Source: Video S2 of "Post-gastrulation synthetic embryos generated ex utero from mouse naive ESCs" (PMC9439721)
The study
The authors mix three mouse cell populations and culture the aggregates outside the uterus: untreated naive embryonic stem cells (ESCs), ESCs with doxycycline-induced Gata4 (iGata4), and either ESCs with doxycycline-induced Cdx2 (iCdx2) or embryo-derived trophoblast stem cells (eTSC). They call the products synthetic embryos (sEmbryos) and ask how they develop.

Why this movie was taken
It shows live sEmbryos at day 8 of the protocol, after roller-bottle culture from day 5. Title cards separate three parts: (1) an undissected iCdx2 sEmbryo with its extraembryonic compartments; (2) sEmbryos dissected out of their extraembryonic tissues; (3) an undissected eTSC sEmbryo. The images appear to be transmitted light, with no fluorescent marker described. Printed arrows and labels name structures; in part 3 these include yolk sac, ectoplacental cone, blood islands, vitelline circulation and heart. Scale bar 200 µm in the last frame. No clock is seen in the frames supplied; frame interval and playback speed are not stated.

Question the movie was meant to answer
What structures and what movements, if any, can be seen in living day 8 sEmbryos, intact or dissected, made with either trophoblast source?

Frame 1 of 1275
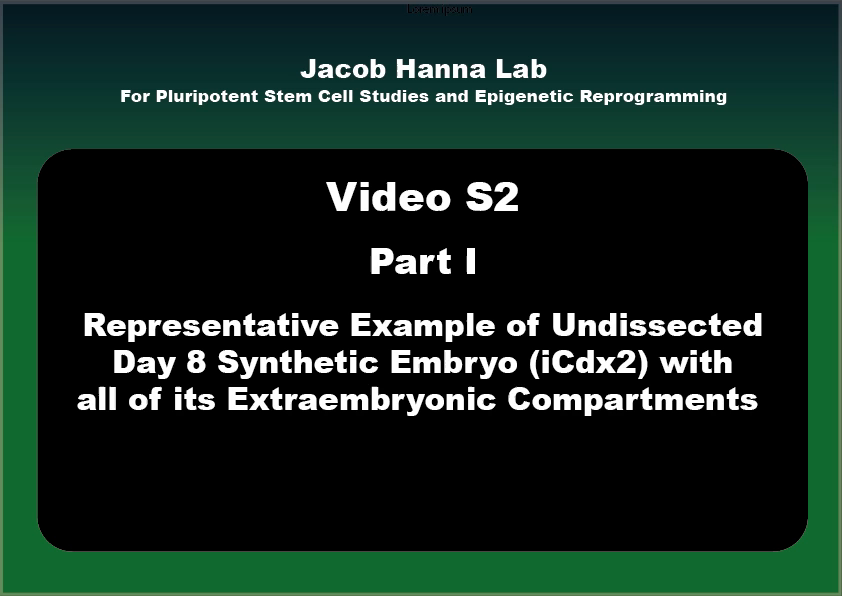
The sEmbryo is built from three mouse cell populations that must sort and signal to one another without a uterus. Untreated naive ESCs supply the epiblast, the source of the embryo proper and of extraembryonic mesoderm such as the allantois and the mesodermal layers of the amnion and yolk sac. Gata4 pushes its ESCs toward primitive endoderm, which forms the yolk sac's endodermal layer. Cdx2 pushes the third population toward trophectoderm, the lineage of the ectoplacental cone.

In natural mouse embryos, Nodal, BMP and Wnt exchange among these lineages patterns the epiblast and drives gastrulation. By about E8.5 the embryo has neural folds, somites and a beating heart, while yolk-sac blood islands produce primitive red cells that enter the first vitelline circulation. Because cardiomyocytes contract and blood cells move within seconds, live imaging can test function that fixed tissue cannot.

This opening frame is a title card, so no tissue is visible and nothing can yet be said about form, heartbeat or flow. It states only that the first specimen is a day 8 iCdx2 sEmbryo, still enclosed in its extraembryonic compartments. If trophoblast and endoderm did their work, a membrane-wrapped embryo should probably appear next; whether anything in it moves remains open.

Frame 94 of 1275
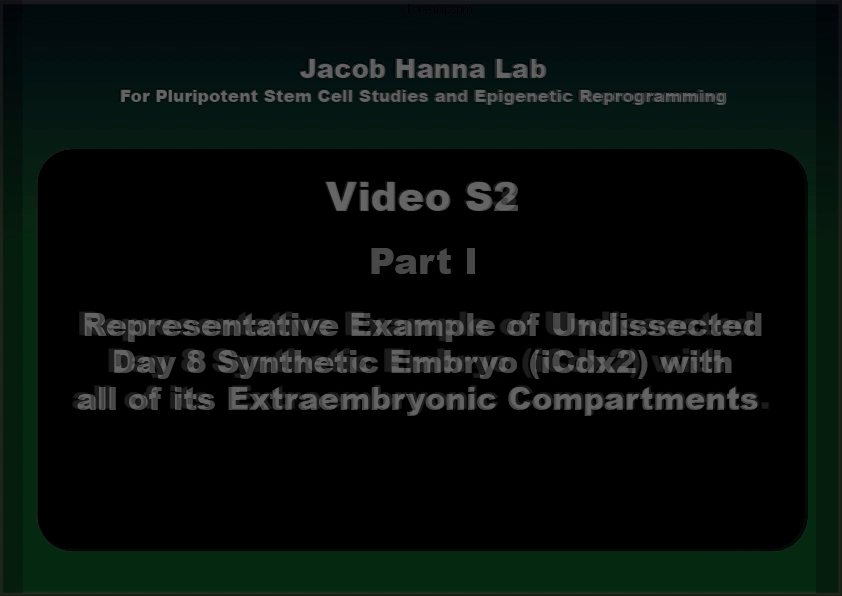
The sEmbryo itself has still not been shown: the title card only fades over this interval, so these frames give no evidence about its tissues, heartbeat or blood flow, and the dimming is an editing transition rather than a change in a specimen.

Leaving the specimen undissected matters for what can be judged next. In natural mouse embryos, the yolk sac and amnion come to surround the embryo as it turns, and the vitelline vessels connect the heart to the yolk-sac blood islands, so only an intact conceptus can show that circuit working as a whole. The cost is that overlying membranes may blur the heart and neural folds. A regular, local twitch would point to contracting cardiomyocytes, whereas drift of the whole sEmbryo would probably be just movement of the medium.

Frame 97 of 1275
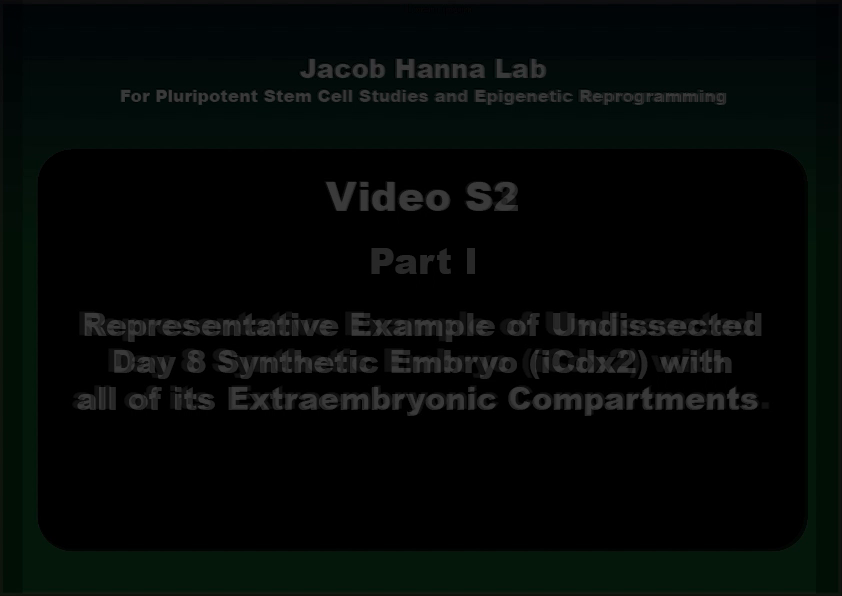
No living tissue has appeared yet: the iCdx2 sEmbryo is still hidden behind the fading title card, so this interval says nothing about its structure, heartbeat or circulation.

The membranes to look for have different origins. In natural mouse embryos the amnion has two layers, mesoderm and a thin ectoderm, both derived from the epiblast. In the sEmbryo, an amnion would therefore be expected to come mainly from the untreated ESCs, whereas a yolk sac would need their mesoderm to line up against endoderm from the iGata4 cells. Seeing a well-formed yolk sac would thus suggest that two of the starting populations had cooperated, although unlabelled images cannot trace which cells built it.

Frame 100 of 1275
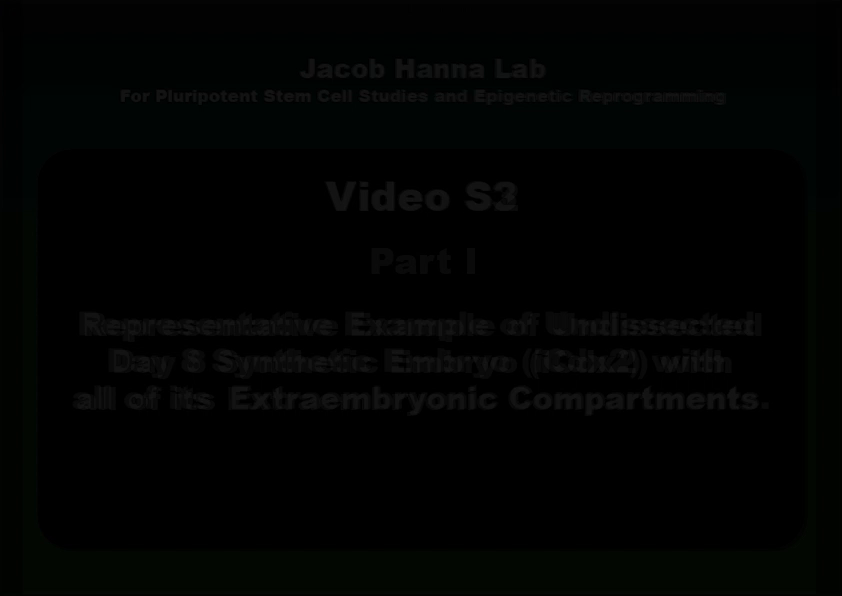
The sEmbryo is still out of view: the title card has faded almost to black, so this interval gives no evidence about its tissues, contraction or blood flow.

Orientation will matter once it appears. In natural mouse embryos, full enclosure by the membranes comes only with axial turning, which begins around E8.5. Before turning, the amnion covers the dorsal side, while the gut endoderm on the ventral side is continuous with the yolk-sac endoderm. How clearly the heart shows through an intact sEmbryo will therefore probably depend on how far it has turned and which way it lies, so failing to see a beat would not by itself mean that the cardiomyocytes are inactive.

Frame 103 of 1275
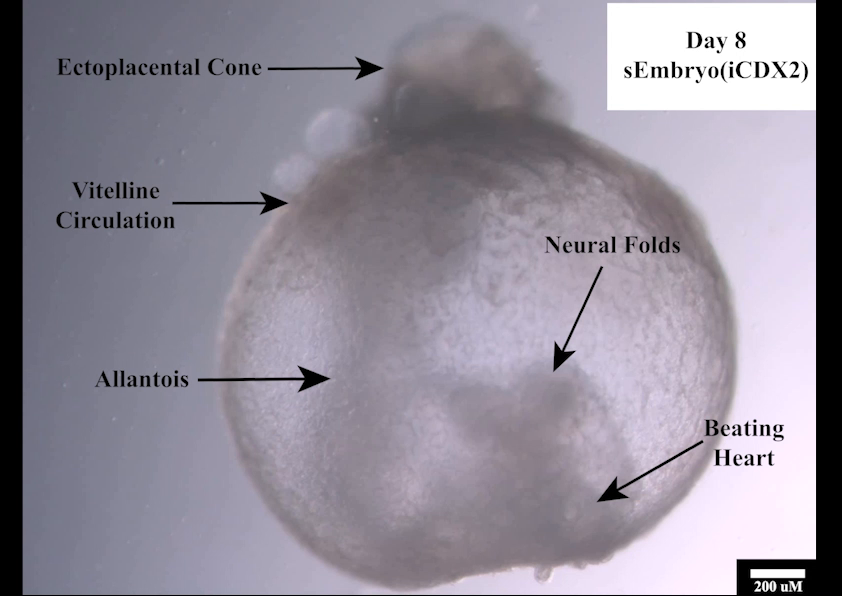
The iCdx2 sEmbryo has organised its tissues along a conceptus-like axis: a rounded yolk sac about 1.9 mm across encloses the embryo, with an ectoplacental cone, labelled as such, capping one pole and the labelled neural folds and heart lying toward the other. Fluid accumulating inside the sac probably keeps it distended, while its mottled wall fits an outer endoderm over a vascularising mesoderm.

The labelled allantois appears as a hazy band extending toward the cone. In natural embryos this mesoderm grows from the posterior end to the chorion and later supplies umbilical vessels, but contact cannot be resolved here. The arrow for vitelline circulation marks a darker rim near the cone, where natural yolk sacs form their belt of blood islands; haemoglobin in primitive red cells may add to this absorption.

The specimen enters by a cut, so this is its starting view, and neither the labelled heartbeat nor blood flow is shown yet.

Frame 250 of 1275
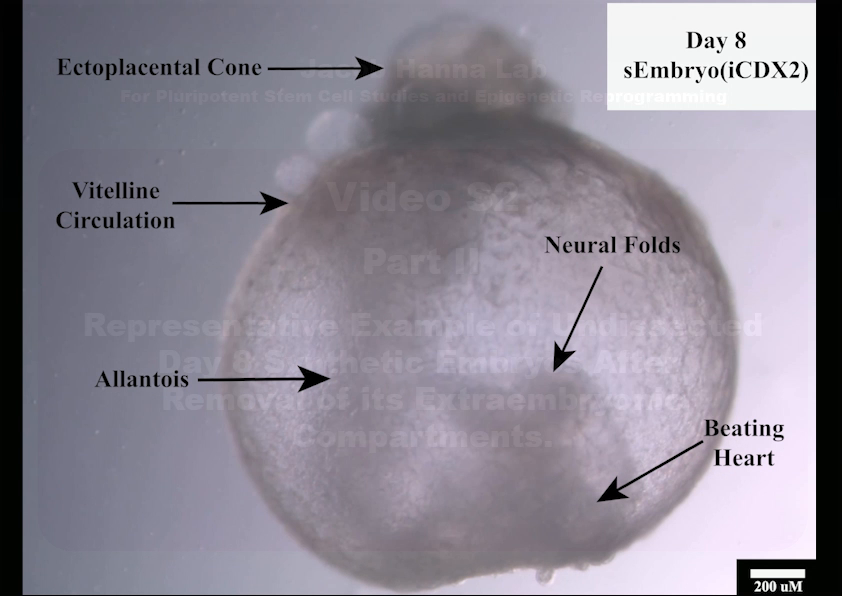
The heart of the iCdx2 sEmbryo contracts slowly inside its intact yolk sac. A patch roughly 120 by 150 µm beside the heart label darkens abruptly while the tissue next to it brightens, stays changed for about 12–15 movie frames, then recovers. This happens three times at regular spacing, about 57 frames apart, the last still in progress as the next card fades in. The same pattern returns in the same place, and the sac's edge beside the embryo shifts with it, while neural folds, cone and far wall stay still. Local, repeated and reversible change fits cardiomyocytes shortening together and then relaxing; drift or focus would affect the whole specimen. The change is faint, probably because the heart is seen through the sac wall, so chamber shape and direction of contraction cannot be read, and the unknown playback speed leaves the true rate open.

Otherwise the yolk sac stays distended and the cone attached, and nothing grows or turns, as expected in a brief live recording. No blood cells can be followed at the vitelline label, so flow still rests on the label. The part II card, for sEmbryos freed of extraembryonic tissue, is now fading in.

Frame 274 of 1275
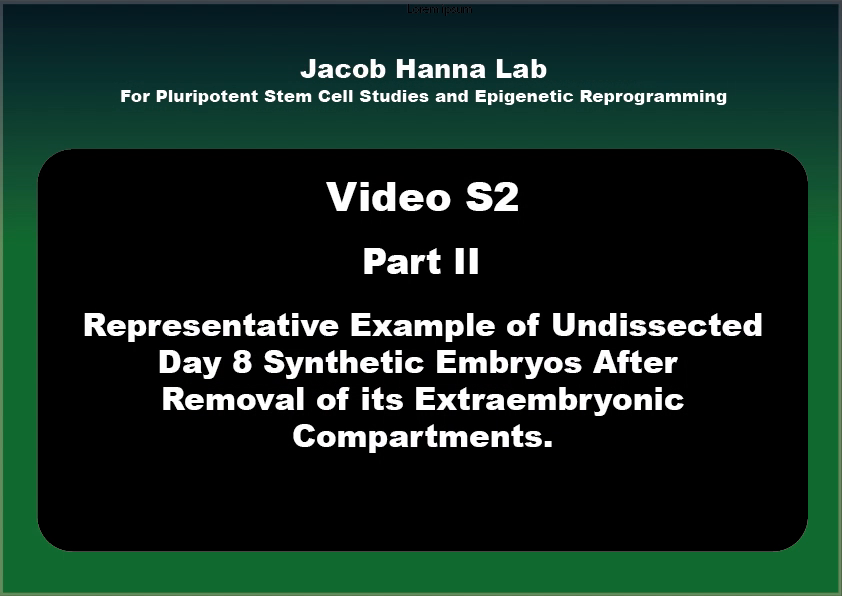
The iCdx2 sEmbryo disappears behind the part II card in this interval. The cross-fade changes the brightness of the whole specimen, so it hides how the latest contraction of the heart region ends, and no dissected specimen has appeared yet.

The card calls the next sEmbryos "undissected" but also says their extraembryonic compartments were removed, so I take them to be dissected. In natural mouse embryos, the early heart is myogenic: cardiomyocytes start calcium-driven contractions without nerves, at first in separate foci of the cardiac crescent, and the calcium waves run from caudal to rostral as the heart tube forms (PMC5059139). A heart freed from the yolk sac can therefore keep beating for a while, and without the overlying wall it should be easier to see. Dissection also cuts the vitelline vessels, however, so part II can test contraction and body form but not an intact yolk-sac circulation.

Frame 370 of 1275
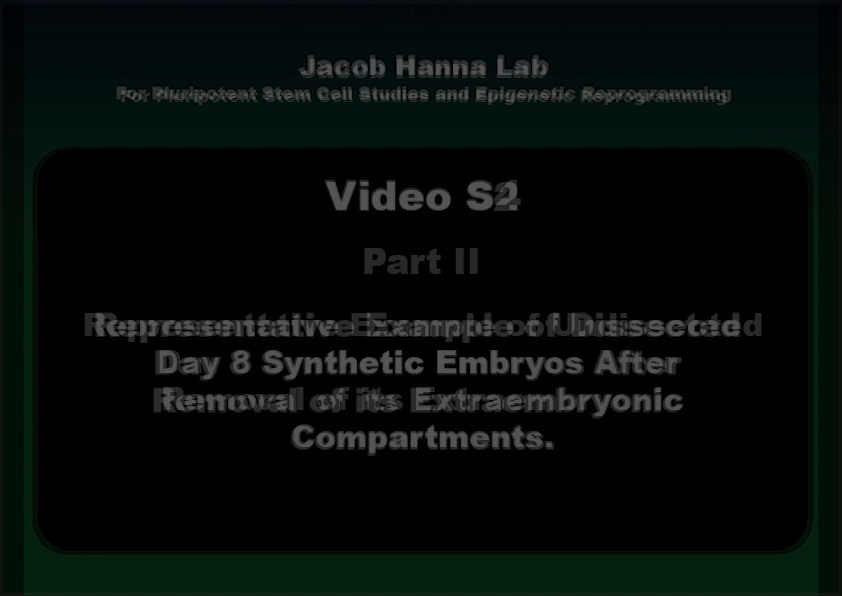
No dissected sEmbryo has appeared yet. The part II card only holds and then fades, so this interval says nothing new about body form or heartbeat. During the fade a second, narrower wording overlaps the card and may read "Dissected", which would fit my reading that the extraembryonic tissues were removed, but the overlap is too blurred to be sure.

Once the embryo is exposed, two features would be informative. In natural mouse embryos, paraxial mesoderm segments into paired somites beside the neural tube, and the heart tube bends rightward as it loops, so both help to stage the embryo. A beat there would show that cardiomyocytes are electrically coupled and contracting, but its rate could not be read from this movie: the playback speed is unstated, and early heart rate falls quickly when an embryo cools on the microscope stage.

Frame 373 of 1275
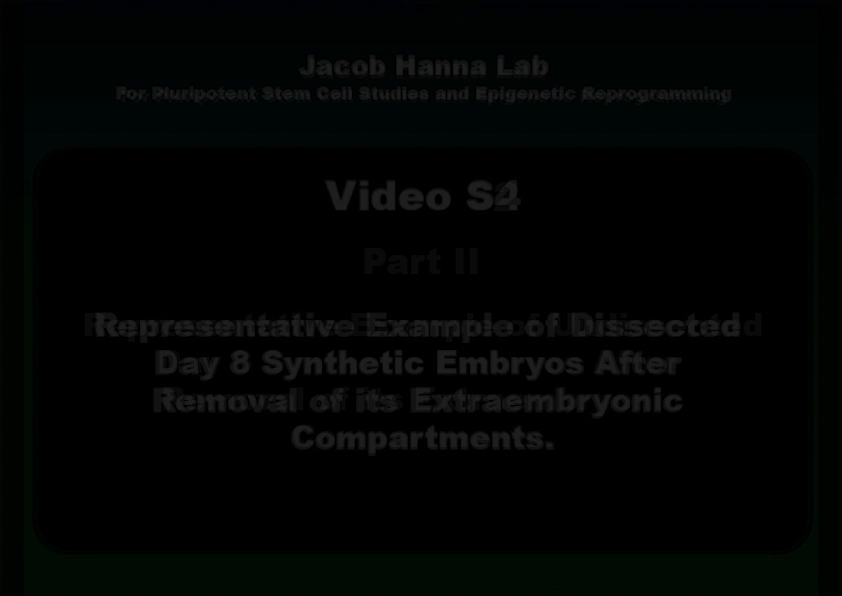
The dissected sEmbryo is still not in view, so this interval adds nothing about its form or heartbeat. It does settle one point: as the older wording fades, the card clearly reads "Dissected", which confirms my earlier reading that "Undissected" was a slip. The card does not say whether these sEmbryos were made with iCdx2 cells or eTSCs, so the trophoblast source for part II should stay open.

Dissection will also affect how the anatomy is read. In natural mouse embryos before turning, the midgut is still open and continuous with the yolk sac, so removing the sac leaves a cut ventral edge that should not be taken for a malformation. It also cuts off venous return from the yolk sac, so a heart beating there would probably be working with little blood to pump, and absent flow would not mean that circulation had failed to form.

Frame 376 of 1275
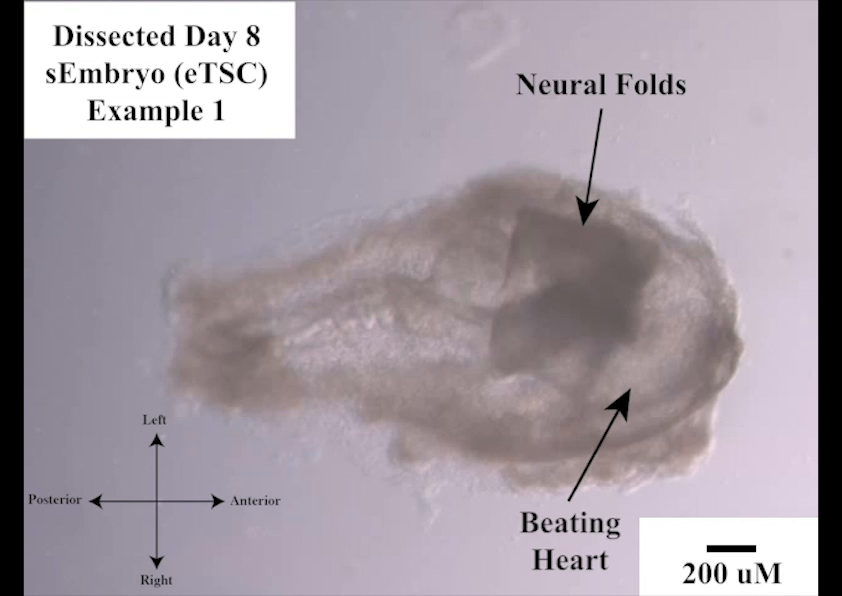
Freed from its membranes, this sEmbryo, made with eTSCs, shows a body organised along a head-to-tail axis: a broad head end carrying the labelled neural folds, and a narrower trunk ending in a dense posterior mass. The folds are the darkest tissue, probably because thick, pseudostratified neuroepithelium, tilted and overlapping here, scatters and absorbs more transmitted light. In natural embryos, cell-shape change and growth of the head mesenchyme raise such folds before they close.

The printed axes imply a dorsal view, so the heart would lie beneath the head and be seen through other tissue, which fits its pale, poorly bounded appearance beside the folds. It is marked on the embryo's right, compatible with rightward looping, but tilt could also place it there. Curved bands around the head may be pericardial wall or membrane remnants, and somites cannot be counted. The specimen appears by a cut, so contraction is still only a label.

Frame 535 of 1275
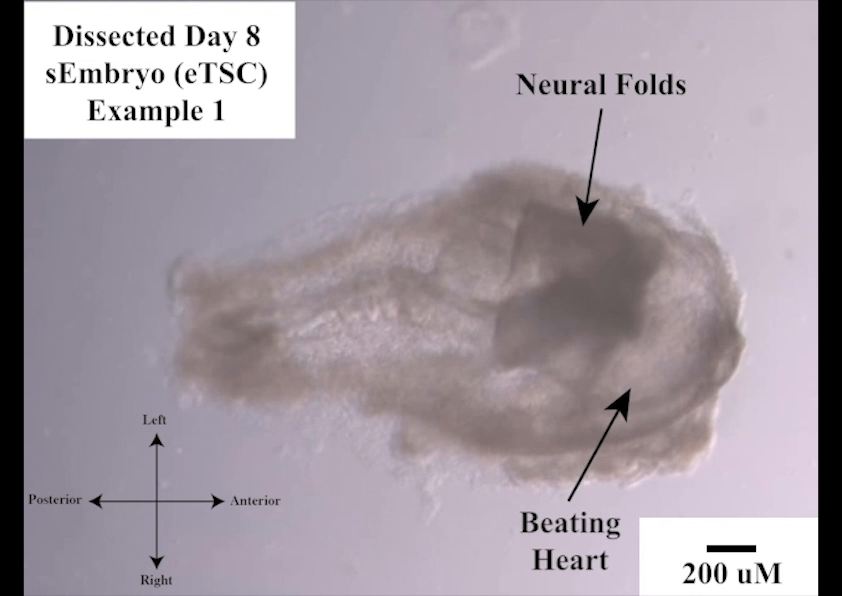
The heart of the dissected eTSC sEmbryo beats repeatedly through this interval. The pale tissue between the neural folds and the front of the head darkens and lightens about every 20 movie frames, some eight times, and the front margin moves back and forth by roughly 10 µm in a matching rhythm, while particles in the medium stay still. A rhythm that is strongest around the labelled heart, and that reverses each time, is what cardiomyocytes contracting and relaxing would produce as they pull on the pericardium and overlying head tissue. It also shows that the heart keeps working after the yolk sac is removed. The trunk and posterior end rock too, but about every 30–33 frames, so that movement cannot simply be one recoil per beat; coarse sampling of the recording may distort either count, and without a known playback speed neither gives a rate.

Over the whole interval the folds and trunk also creep about 25–35 µm toward the embryo's left and slightly anterior, probably by passive sliding of an unanchored body. The neural folds stay open and the body keeps its form, as expected for a brief recording, since folds take hours to meet and fuse.

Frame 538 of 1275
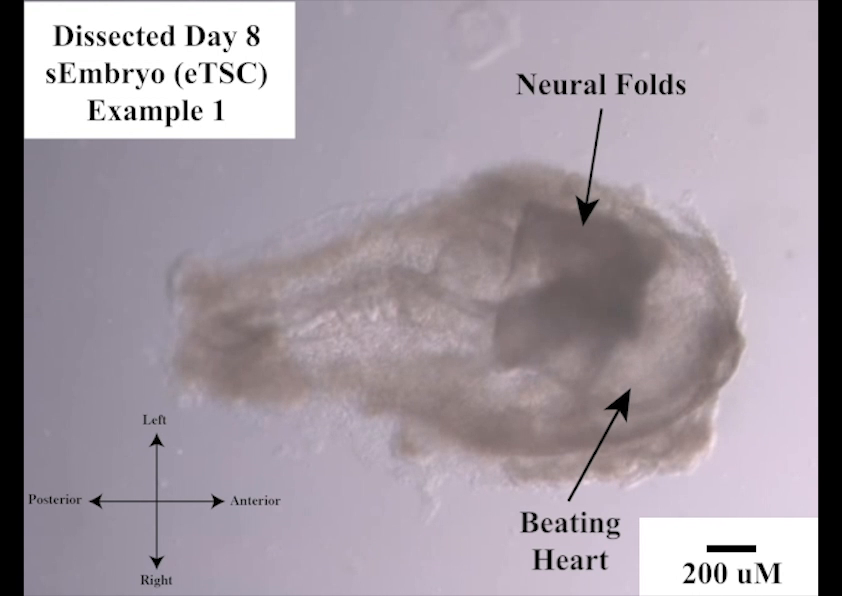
The heart of the eTSC sEmbryo is finishing one relaxation in these three frames. The pale tissue by the heart label, dark a few frames earlier, lightens a little further, and the front of the head shifts by only about 2 µm, while trunk and posterior end hold still. The change is slight, but it lies mainly at the heart and continues the cycle already under way, so it reads as the slow end of a beat rather than noise.

In natural mouse embryos, relaxation takes time because calcium must be cleared from the cardiomyocytes before the wall can slacken and the lumen refill. A brief sample within that phase will therefore look almost motionless even when the heart is working normally.

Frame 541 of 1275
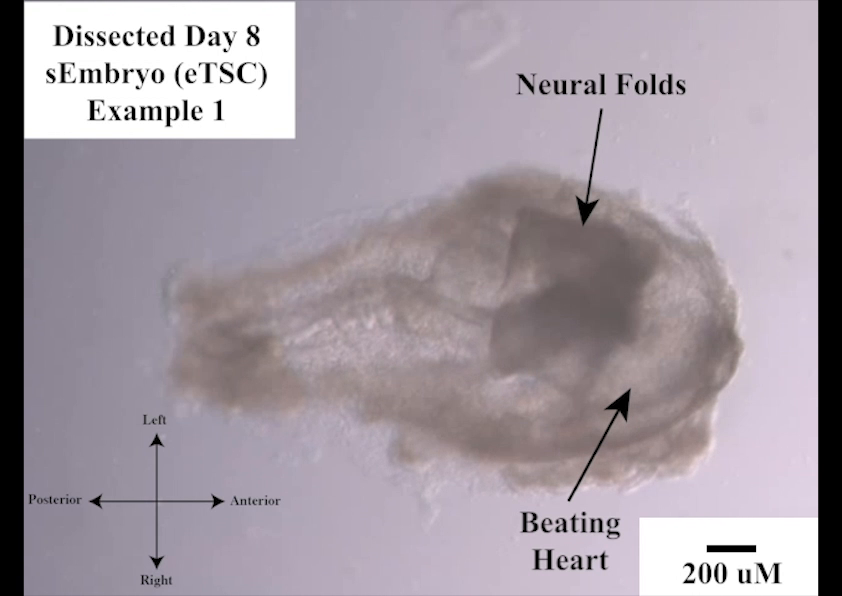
The eTSC sEmbryo does not jerk here; the recording of it starts again. At the end of this interval the folds, trunk, posterior end and head margin return together to exactly where they stood when this specimen first appeared, which undoes in one step the 25–35 µm of slow leftward creep. Real recoil from a heartbeat would not restore every part of an unanchored body to its earlier position and texture.

This abrupt shift therefore says nothing about cardiac force. The evidence for a beating heart remains the repeated local darkening and lightening beside the neural folds before the restart, which does not depend on the jump.

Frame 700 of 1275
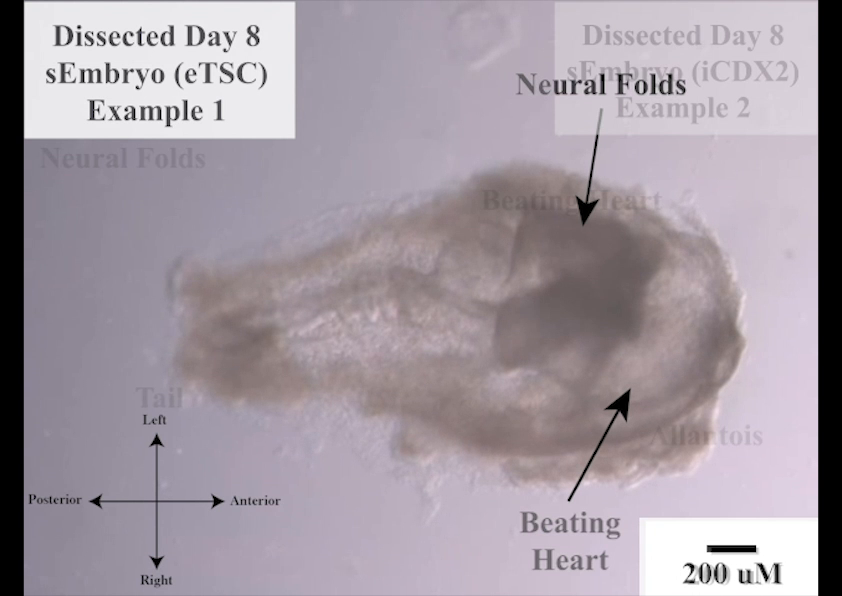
The heart of the eTSC sEmbryo is shown beating again, but this is the same recording played a second time, so it adds no new beats. The tissue by the heart label again darkens and lightens about every 20 movie frames, the front of the head moves with it, and the folds and trunk again creep some 25–30 µm toward the embryo's left and slightly anterior. The creep is repeated, not a recovery from a jerk.

The replay does make the rhythm easier to recognise. The movement is concentrated in front of and beside the neural folds, where the heart is labelled, although the heart's own outline is too pale to separate chambers or to tell filling from emptying. The neural folds remain open and the body keeps its shape, so what moves is mechanical rather than developmental.

Labels for Example 2, an iCdx2 sEmbryo, are now fading in. Its named tail, allantois and heart should allow comparison with this eTSC sEmbryo, although its own tissue cannot yet be judged.

